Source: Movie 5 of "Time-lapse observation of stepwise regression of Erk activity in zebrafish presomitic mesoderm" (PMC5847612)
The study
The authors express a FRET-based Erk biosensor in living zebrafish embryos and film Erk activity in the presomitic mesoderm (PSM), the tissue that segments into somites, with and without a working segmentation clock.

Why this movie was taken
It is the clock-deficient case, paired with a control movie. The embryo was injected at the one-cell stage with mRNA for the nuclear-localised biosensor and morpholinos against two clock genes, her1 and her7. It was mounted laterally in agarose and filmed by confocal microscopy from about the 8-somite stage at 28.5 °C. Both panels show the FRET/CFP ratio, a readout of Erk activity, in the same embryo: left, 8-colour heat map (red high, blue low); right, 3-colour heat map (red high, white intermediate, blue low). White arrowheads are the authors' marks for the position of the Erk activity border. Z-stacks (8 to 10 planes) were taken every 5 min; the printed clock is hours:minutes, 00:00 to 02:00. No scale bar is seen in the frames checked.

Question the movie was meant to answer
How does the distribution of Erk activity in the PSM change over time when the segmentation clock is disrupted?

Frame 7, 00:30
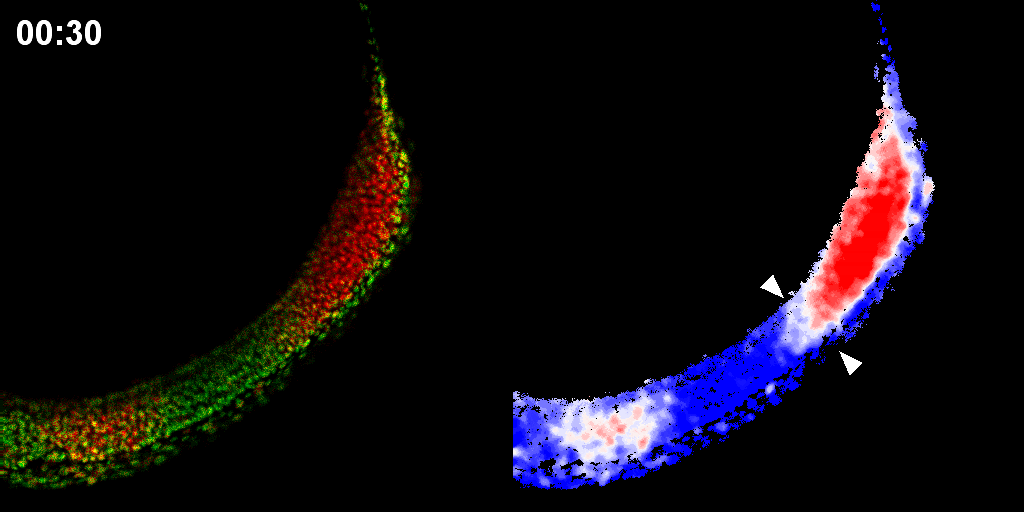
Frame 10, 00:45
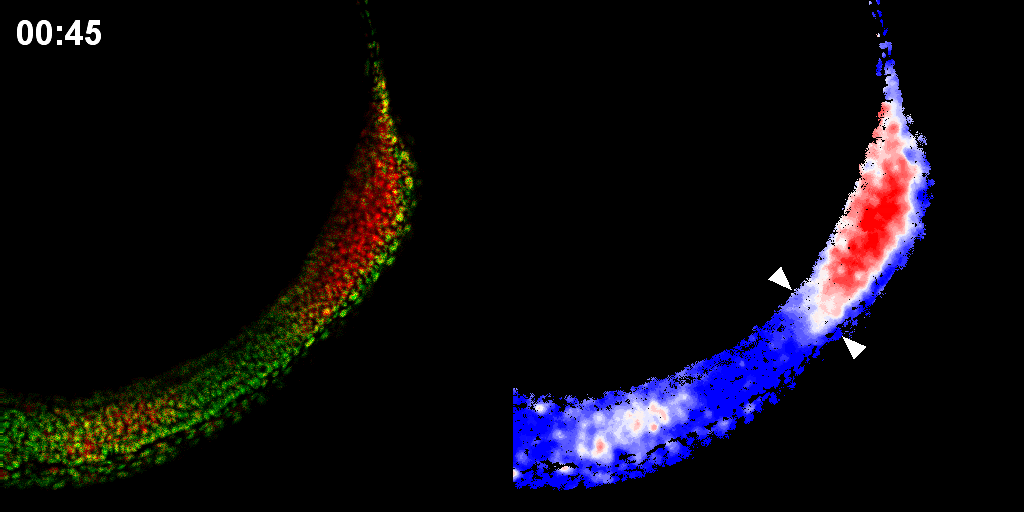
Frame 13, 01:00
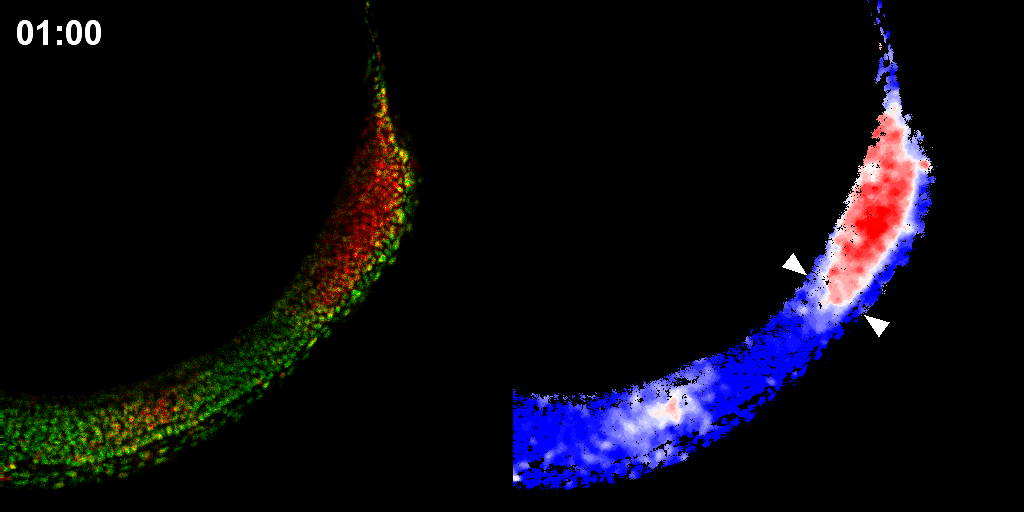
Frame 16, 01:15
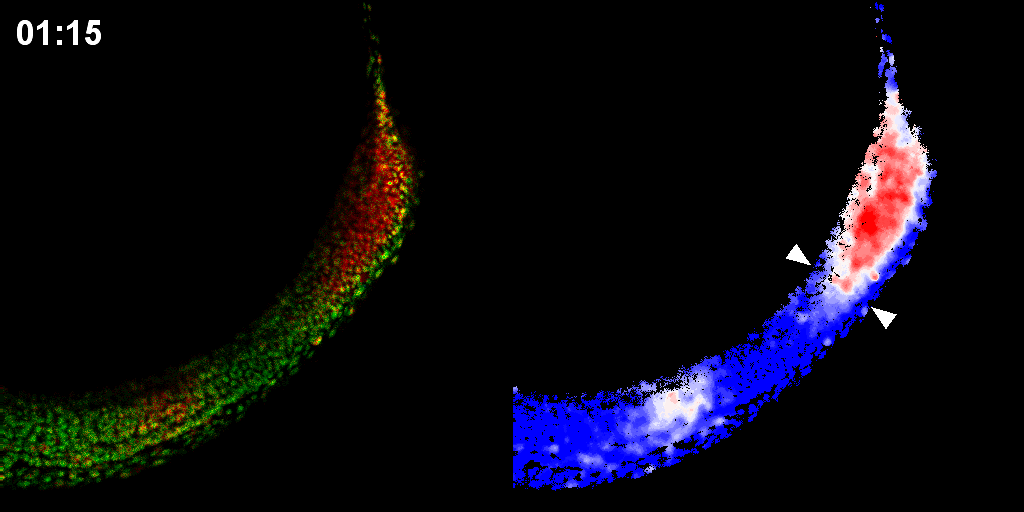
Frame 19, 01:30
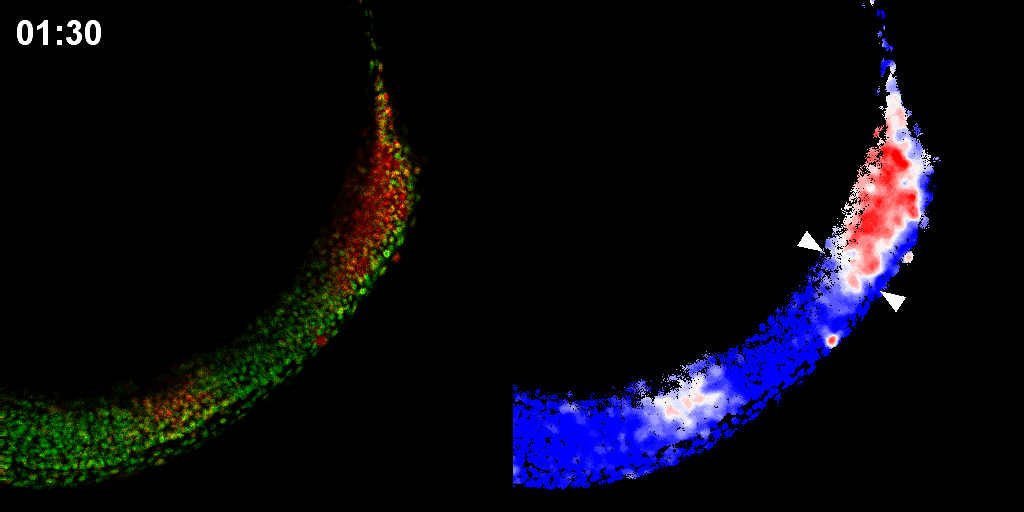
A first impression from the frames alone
A half-hour beat may persist in the supposedly irregular border retreat. In the frames, the larger tailward shifts of the marks arrive at 00:25, 00:55, 01:25 and 01:55, with holds just before each. That is a 30 min spacing at 5 min sampling. The first three are similar in size and the fourth is smaller. The smaller shifts at 00:10 and 01:40 fall about midway between these times. The earlier notes and the paper stress irregularity, yet step timing may be more regular than step size. Wild-type zebrafish somite cycles at this temperature are known to last roughly half an hour. Inference: residual Her1/Her7 activity, another oscillating input, or a relaxation-type Erk switch with its own period could pace the larger steps while the clock normally sets their size. Picking the larger shifts after seeing them, coarse sampling and hand-placed marks could also produce this pattern.

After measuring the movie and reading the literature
Half-hour beat without the clock not established
In the one clock-knockdown fish embryo that can be checked, the authors' marks for an Erk signalling border make their three biggest jumps 30 minutes apart, but three jumps are too few to show a rhythm, the timing changes when the border is measured without the marks, and the same jumps are already plotted in the paper as irregular steps.

The tests this claim most needs, other clock-deficient embryos and a clock reporter, cannot be run on this material, and the tests that could be run did not support it.

In zebrafish the border between Erk-active and Erk-inactive presomitic mesoderm retreats tailward in steps. The question is whether the steps keep half-hour time when her1 and her7 are knocked down.

The jumps of the authors' marks are there. They move 17.1, 16.0 and 16.3 px at 00:25, 00:55 and 01:25. Tissue near the border moves only about 0-2 px per frame, so stage drift is not the cause. But the fourth proposed beat, 8.1 px at 01:55, is no bigger than off-beat moves at 00:10 (9.7), 00:30 (8.1), 01:00 (7.8) and 01:40 (7.8). The beat is three jumps, two intervals, in one embryo.

Shuffling the steps gives p = 0.10 at 30 min, or 0.59 when the period is free above 20 min. The same test on one control embryo's marks finds a 25-min rhythm at p = 0.008. The morphant's stronger regularity is at 15 min, three frames, which the claim did not predict.

Traced without marks, some contours follow the arrowheads closely (correlation up to 0.80) and one shows large steps at 00:30, 00:55 and 01:25, which favours the claim. Neighbouring contours step at other times: 4 of 91 traces put all four largest steps near the proposed beats, 45 put three, no more than shuffling gives (p = 0.10). This negative is limited, because the unmarked method also missed the control's rhythm.

No other movie is an independent check. Movies 6 and 8 are the same embryo, which the authors scored by cell tracking at 20 and 35 min.

The paper already plots the steps. Fig 4c has change-points near 9, 19, 49, 77, 94 and 110 min; the higher rises are roughly half an hour apart, with two smaller ones. The authors called the timing irregular. Their pooled intervals from five morphants run from about 9 to 48 min with no cluster at 30, while controls show evenly spaced peaks. Contours were selected for clear steps, which may sharpen patterns.

A bistable Erk model without a clock also steps at variable times, so residual Her activity is not needed. It is not excluded either; mechanism is untested.

Verdict: real jumps, already plotted, unproven beat. Most likely a chance run in irregular stepping (inference, about 70%). Fig 5 and Supplementary Fig S2 were read by caption only. Reanalysing the five morphant contours with steps weighted by size would settle it.

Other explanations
(1) Mark placement or contour selection sharpened the pattern (contributory, about 50%; not exclusive). For: the clearest stepwise isoline, with the largest velocity variation, was chosen; neighbouring isolines move at other times. Against: unmarked contours partly reproduce the marks.
(2) Residual Her1/Her7 in a morphant (about 12%; untested). For: knockdown, spacing near the control cycle (29.4 +/- 4.6 min). Against: the paper states the morpholinos phenocopy the b567 deletion; broad pooled morphant intervals; no clock reporter.
(3) Another oscillator or a relaxation-type Erk switch with its own period (about 5%; untested). For: a bistable-Erk model still steps without the clock. Against: that model gives highly variable step times.
(4) Stage drift or repeated frames (under 3%): excluded as the source of the jumps.
(5) A 15-min biological grid (about 5%): p = 0.0016 in marks, but post hoc, three-frame sampling, and the unmarked mean trace peaked at 47.5 min with p = 0.51.

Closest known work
Nearest: PMC5847612 (source, opened): same embryo, same steps plotted in Fig 4c; it concludes irregular timing. What is left as new is only the reading that the larger steps keep a half-hour period, and that is unproven. PMC6361423 (opened at passages): bistable Erk model; without the clock the border alternates movement and stops with highly variable periodicity; same in having steps, differs in predicting no fixed beat. PMC10102234 (opened at passages): Her1/Her7 and Erk signalling both repress ripply; no border timing in clock-deficient embryos in passages read. PMC3404119 (opened at passages): her1 morpholino in her7 mutants gives segmentation failure along the axis; no Erk timing in passages read. PMC10576776 and PMC6337290: abstracts only.

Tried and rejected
Isoline tracing on the unfiltered ratio: noisy, thresholds disagree, one level supports three of the beats. First drift call failed on a library argument, rerun in a check. Control traces at the same beat phase: 10 of 86 had three hits, a phase-specific comparison only. Unmarked periodicity test judged underpowered because it missed the control's rhythm. Literature searches found no report of a persistent Erk beat in her1/her7-deficient fish in this open-access set. On rechecking I changed the novelty from 'not real' to 'in the source paper': the jumps exist and are plotted there, and my tests cannot prove that no beat exists.

